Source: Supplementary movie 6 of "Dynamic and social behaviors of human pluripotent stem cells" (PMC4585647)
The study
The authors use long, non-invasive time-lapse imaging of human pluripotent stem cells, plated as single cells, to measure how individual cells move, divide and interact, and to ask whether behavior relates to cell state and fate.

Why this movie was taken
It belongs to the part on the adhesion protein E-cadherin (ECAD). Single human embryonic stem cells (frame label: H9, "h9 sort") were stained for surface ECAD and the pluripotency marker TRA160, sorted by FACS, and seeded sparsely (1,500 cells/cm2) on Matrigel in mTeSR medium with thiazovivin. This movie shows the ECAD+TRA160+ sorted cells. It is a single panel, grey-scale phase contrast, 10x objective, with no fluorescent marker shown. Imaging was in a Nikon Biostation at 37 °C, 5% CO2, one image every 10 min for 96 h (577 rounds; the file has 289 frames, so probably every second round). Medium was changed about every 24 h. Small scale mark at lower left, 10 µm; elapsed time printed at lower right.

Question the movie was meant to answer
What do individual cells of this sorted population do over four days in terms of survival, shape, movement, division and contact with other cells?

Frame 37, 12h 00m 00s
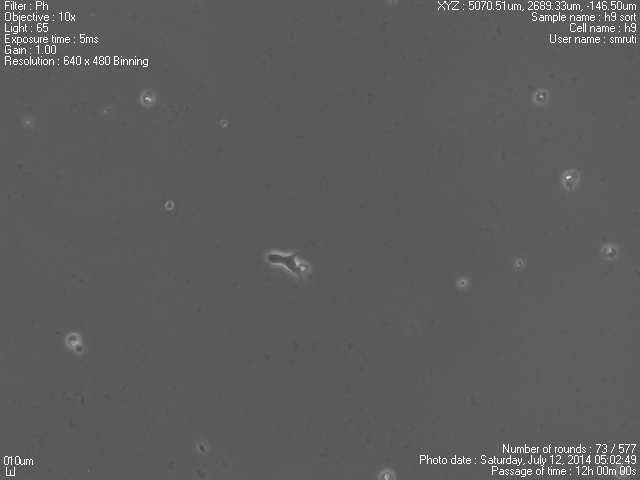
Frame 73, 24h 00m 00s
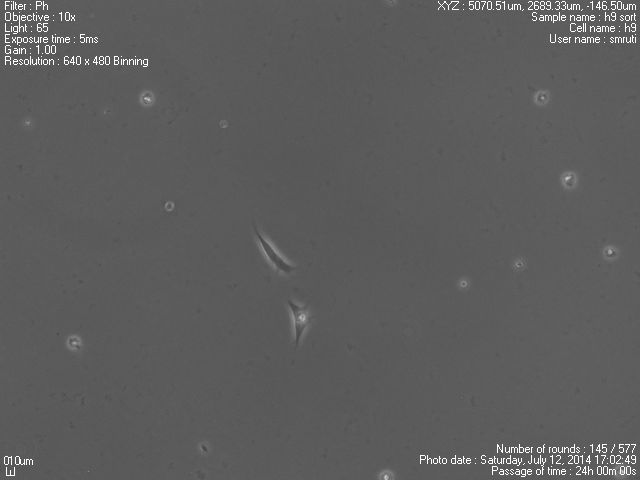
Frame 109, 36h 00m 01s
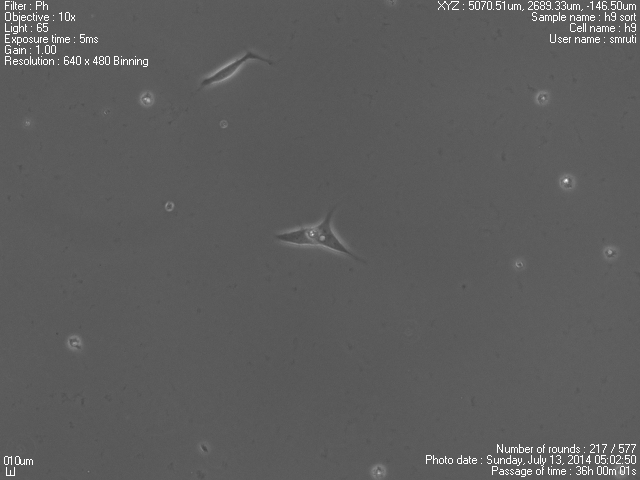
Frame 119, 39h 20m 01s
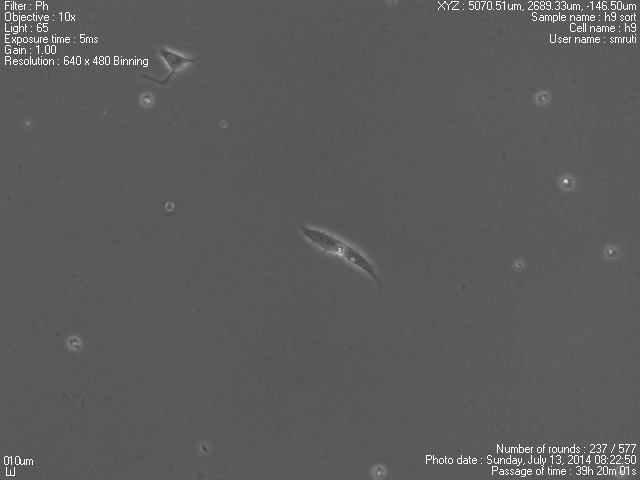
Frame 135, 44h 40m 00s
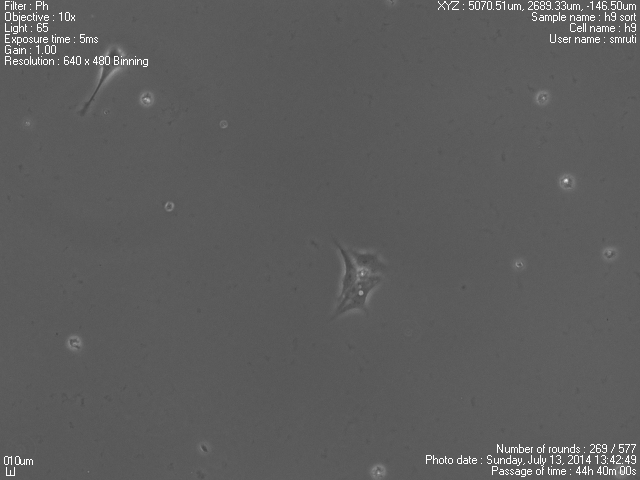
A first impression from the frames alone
Cohesion switch: sisters separate after the first division, but the lineage never separates again after they rejoin. Seen: the first two sisters stretch end to end and part at about 22h 20m. They touch again at 28h 20m, and one probably divides at 31h 20m-31h 40m. From then to 96h no living cell is seen leaving, despite strong stretching and repeated contraction. Known: E-cadherin contacts strengthen with time and contact area, and dissociation can damage or internalise surface cadherin. Inference: the lineage may pass from breakable to stable adhesion between about 22h and 31h, through recovered cadherin, wider interfaces, more partners or reduced traction. Surface E-cadherin at sorting evidently did not make the first sister contact permanent.

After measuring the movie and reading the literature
Stem cell sisters part once, then stay together
In one human stem cell clone, two sister cells drifted apart for six hours, touched again and grew into one lasting cluster, but one separation is too little evidence for a switch in stickiness.

First, what is missing: no film here shows cadherin, blocks it or varies ROCK drug, and only one informative break occurs in this movie. A cohesion switch cannot be tested.

The events are real. The founder of this sorted E-cadherin-positive clone divides at 10h40. For 11 hours its daughters lie end to end, joined by a narrow neck and pulled by long opposed protrusions. The neck is a thread at 22h00 and gone at 22h20. The sisters stay apart for 18 of 18 frames, with gaps up to 31 px (about 35 um), and touch again at 28h20. One divides at 31h20-31h40. In all 204 frames from 28h20 to 96 h, segmentation finds one living group; extra objects are stationary debris. The same segmentation detects the earlier split. The group survives stretching and strong contraction.

The inference is weak. The rejoined pair hangs by a thin bridge, like the one that broke, and was a pair for only three hours before a division. With one break in about 79 h of attachment, constant-rate chance puts it in the first 11.3 h with probability about 0.14. Cell number, contact age and medium change together.

Drug loss does not explain the rejoining: cells were plated in thiazovivin, but the only exchange detected is at 46 h. The island then shrinks, yet re-expands by frame 166, and contracted as strongly at frame 106.

Other films cut both ways. Of six sister pairs followed in three films, two parted and both returned; four did not part in sampled frames. Movie 3a groups held. Against lasting cohesion, a chain in movie 4a broke across an apparent medium change, and a small piece left an island in trisomic movie 11, nucleus unverified.

The source paper prints the sequence in Fig. 4b, separate at 24.9 h and joined at 32.2 h, without comment. The nearest paper opened, PMC5428844, found that 12 of 22 H9 sister pairs first separate and then return. What remains new is one sorted clone staying whole for 67h40 afterwards.

My reading: ordinary part-and-return of a motile pair. Traction as cause, and stabilisation by added neighbours, are inferred and untested. Break counts per contact-hour against cell number and age, in many clones, would decide.

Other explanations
(The later-cohesion rivals below overlap and need not sum to one.)
(1) E-cadherin recovers after sorting, so adhesion switches from breakable to stable at 22-31 h: about 0.1. For: Accutase, antibody and sorting are in Methods; later cohesion. Against: the break comes at 22 h, late for recovery; the rejoined contact is still a thin bridge; no cadherin readout; n = 1.
(2) Loss of thiazovivin restores contractility and cell-cell integrity: about 0.1. For: sorted cells were plated in thiazovivin; area falls from 2,937 px (frame 136) to 1,763 (frame 146) around the 46 h exchange; PMC2500174 reports that Rho-ROCK-myosin maintains ES contacts (abstract only). Against: exchange is 18 h after rejoining, no loss in 28-46 h, the area rebounds to 3,302 px by frame 166, and an equally strong contraction (1,264 px, frame 106) precedes the exchange. Drug persistence unknown.
(3) Constant break rate and chance: about 0.4, not rejected (0.14 above).
(4) Artefact or missed loss: <0.05. Part-and-return within 20 min, or pieces under 150 px, could be missed.
(5) The attached dead cell or debris mechanically affected the pair: untested; it was on one sister during both break and rejoining.

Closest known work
Nearest opened: PMC5428844 (keyword passages). H9 sister pairs on Matrigel in mTeSR1: 10 of 22 keep moving apart, 12 of 22 first separate then come back (mean maximum separation 117 um, end 42 um). Same: cell line, substrate, part-and-return of sisters. Differs: not cadherin-sorted, and the passages read do not follow cohesion through later divisions. Left as new: only that one ECAD+TRA160+ clone stayed whole for 67h40 after rejoining.
PMC4110749 (keyword passages): sparse hESC time-lapse; cell contact raises survival and cell-cycle re-entry. Differs: scores fate, not contact breakage. It cites Li et al. 2010 on movement, ROCK, E-cadherin and clonogenicity, which I did not open.
PMC2500174 (abstract only): Rho-ROCK-myosin maintains ES cell contacts. Differs: no sister-pair timing.
PMC6814789 (abstract only): hESC seeding and colony clonality.

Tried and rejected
Medium exchange as trigger of rejoining: rejected, because label and debris washout are at 46 h, not 26-28 h; one object lost at frame 80 was isolated. Drift or repeated frames: none. Later extra segmented objects: static debris. Upper-left lineage as replicate: daughters in contact for about frames 174-216, partly off-field, no parting, then rounding and deterioration. Movie 3a: two dividing pairs stay joined in sampled frames, one leaving the field; a four-cell chain with thin links holds. Movie 4a: one pair parts and returns, a second stays joined to about frame 110; later a chain breaks, across an apparent medium change with dying cells. Movie 11: a small piece leaves a multicellular island at frames 225-227, nucleus unverified, trisomic line. The other sister's division (about frames 97-108) was not resolved.

